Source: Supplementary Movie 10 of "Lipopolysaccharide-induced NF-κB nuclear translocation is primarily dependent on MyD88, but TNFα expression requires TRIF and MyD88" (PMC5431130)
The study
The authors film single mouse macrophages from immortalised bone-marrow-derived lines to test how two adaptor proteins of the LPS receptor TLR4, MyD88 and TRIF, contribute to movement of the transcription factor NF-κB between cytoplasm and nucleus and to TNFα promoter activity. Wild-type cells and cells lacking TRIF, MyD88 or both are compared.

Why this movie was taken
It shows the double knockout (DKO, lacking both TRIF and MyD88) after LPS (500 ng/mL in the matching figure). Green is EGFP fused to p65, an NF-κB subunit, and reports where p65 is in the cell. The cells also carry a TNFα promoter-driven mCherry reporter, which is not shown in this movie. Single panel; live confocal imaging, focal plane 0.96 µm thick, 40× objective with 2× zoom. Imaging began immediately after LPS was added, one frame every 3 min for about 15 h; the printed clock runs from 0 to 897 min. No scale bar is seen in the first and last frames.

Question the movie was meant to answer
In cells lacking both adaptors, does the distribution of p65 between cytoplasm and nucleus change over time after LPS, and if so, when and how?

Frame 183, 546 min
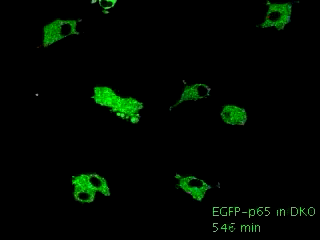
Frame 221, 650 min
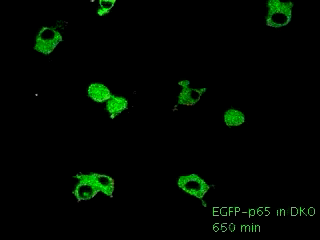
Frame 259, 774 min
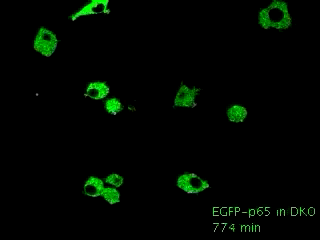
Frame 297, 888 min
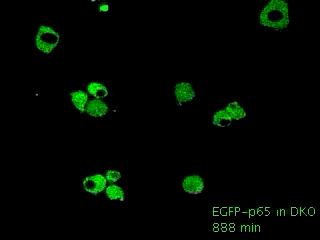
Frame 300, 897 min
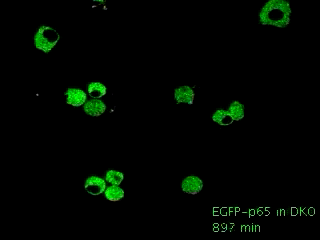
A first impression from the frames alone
Mitoses cluster in the last three hours after none was recorded for about 12 hours. Even filling with dimming begins at about 714, 795, 828, 873 and 888 min. The first three cells become two; the last two are only probable mitoses. That is about half of the small field in three hours, after none noted before. Asynchronous cells would usually spread divisions more evenly. Possible causes are partial synchronisation by plating or fresh medium, a delay from LPS or light followed by release, or chance. TLR4 signalling needs MyD88 or TRIF, so an LPS effect here would need another route.

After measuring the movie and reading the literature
Late-clustered macrophage divisions: real, probably not LPS
In one small field of macrophages lacking both LPS adaptor proteins, 5 of the 9 cells fully in view entered division in the last three hours (3 seen to split) after none was seen for nearly 12 hours, but three sibling movies do not show the same cluster, and the cause is untested, with chance plus partial alignment the likeliest.

The tests that would settle the cause cannot be run: the paper has no untreated double-knockout movie, no second field and no low-light control. What follows is a count from one field, with a ranking of causes.

The count holds. Of 9 cells fully in view at 711 min, 5 enter mitosis by the end. The bright-field movie of the same field agrees. Three round up smoothly, lose the dark nucleus, dim and become two cells: starts at 714, about 793 and about 828 min, daughters at 756, 822 and 852-855 min. Two more take on the same state at about 873 and 887 min and are still undivided at 897 min. Brightness falls by a fifth to nearly a half in 5 of 5; 3 of 3 non-dividing cells show no such fall. I saw no division in frames 1-240 in either channel. That rests on the eye: an automated scan found only 1 of the 5 late cells, so its lack of early hits proves little.

Is it more than chance? The scan probability is 0.006 for five independent cells, 0.025 if the touching pair counts once, and 0.03 for completed divisions alone. A simulation of independent cycling makes the full pattern rarer still. These go against pure chance, but the pattern was chosen after viewing and neighbours may be related.

The cluster repeats in 0 of 3 other genotypes. TRIF-deficient cells split at about 45 min and enter at about 378 min; MyD88-deficient cells enter at about 495-519 (two) and 801 min; one wild-type cell enters at 771 min. Two of 6 starts outside the double knockout fall in the same late window, against 1.2 expected; two further suspects were checked and not counted. A strong clock shared by all lines is not supported. A weak one is not excluded, since wild-type, MyD88-deficient and double-knockout fields show no start in the first 8 h, and cells had settled for 8 h before filming.

Light could delay entry, and one wild-type and one MyD88-deficient mitosis last 100 min or more and end abnormally. The 3 completed double-knockout mitoses are short, and illumination never stops. LPS is the least likely cause: the nearest paper I opened on this subject finds that LPS arrest needs TRIF.

The source paper mentions division only to exclude cells; none of its four figures shows division timing. What is new is only a small count, most likely chance with partial alignment.

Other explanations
(a) Light or imaging stress delays entry: about 17%. For: PMC10620154 cites dose-dependent inhibition of entry at 488 nm and shows longer mitosis; 1 WT mitosis lasts about 114 min and 1 MKO about 100 min, both ending multi-lobed; no WT, MKO or DKO start before about 495 min. Against: light never stops, so no obvious release; 3 of 3 completed DKO mitoses are short; TKO enters at 378 min under the same stated settings. Untested: no low-light movie.
(b) LPS delay then release in DKO: about 4%. Against: paper reports no NF-kB entry or reporter activation in DKO, and the arrest in PMC7109521 needs TRIF. Untested: no untreated DKO movie.
(c) Lost LPS arrest because TRIF is absent: about 10%, and it bears on how many divide, not when. For: 2 TKO cells divide. Against: 1 WT and 3 MKO cells also enter mitosis in LPS.
(d) Focus or filling artefact: under 2% for the 3 divided cells; about 10% for each of the other 2. Even filling alone occurs in non-dividing rounded cells.
(e) Rest: unknown shared timer, see novel case.

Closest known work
Nearest by subject, PMC7109521 (passages opened): LPS through TLR4 causes TRIF-dependent, MyD88-independent G0 arrest in human primary macrophages. Same: LPS, adaptors, macrophage cycle. Differs: human primary cells, no division times in the passages read, no double knockout. It fits DKO cells continuing to divide but not their bunching.
Nearest by method, PMC10620154 (passages opened): light prolongs mitosis, more so for later entries, 3-min interval over 12 h, RPE1 cells.
PMC5431130 (source, opened): dividing cells excluded, no timing.
PMC8718804 (passages opened): blue light on PC3 cells, mitotic delay not a sensitive readout.
PMC8582589 (passages opened): J2-immortalised macrophages; no doubling time in passages returned.
PMC6303304, PMC13473582 (search result only): sister-cell correlation and colony synchronisation.
Left as new: only the count, 5 of 9 DKO cells entering mitosis within about 3 h in one field.

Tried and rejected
- Bleaching or display change: rejected, 3 of 3 non-dividing cells do not show the drop.
- Even filling as a marker alone: rejected, the centre cell fills without dimming.
- Automated mitosis scan: failed its positive control (1 of 5 DKO, 0 of 2 TKO, 2 of 3 MKO, 0 of 1 WT, plus 3 early WT hits); not used as evidence of absence.
- Missed starts in sibling movies: rechecked at 15-min sampling; none added. Small or edge cells could still be missed, and TKO and MKO were seen in EGFP only.
- Two late suspects in MKO and TKO: not mitotic by shape and lasting dimming. Counting one would make it 3 of 7 late (P = 0.16; Fisher p = 0.07), weakening any DKO-specific claim.
- Blebbing cell beside the four-armed cell: not a division; a visiting round cell joins at about 290 min and appears to break into blebs and debris.
- Independent-cycling simulation: pattern rare (about 0 to 0.0025 by setting and definition), against my chance reading, but chosen after viewing and assumes unrelated cells.

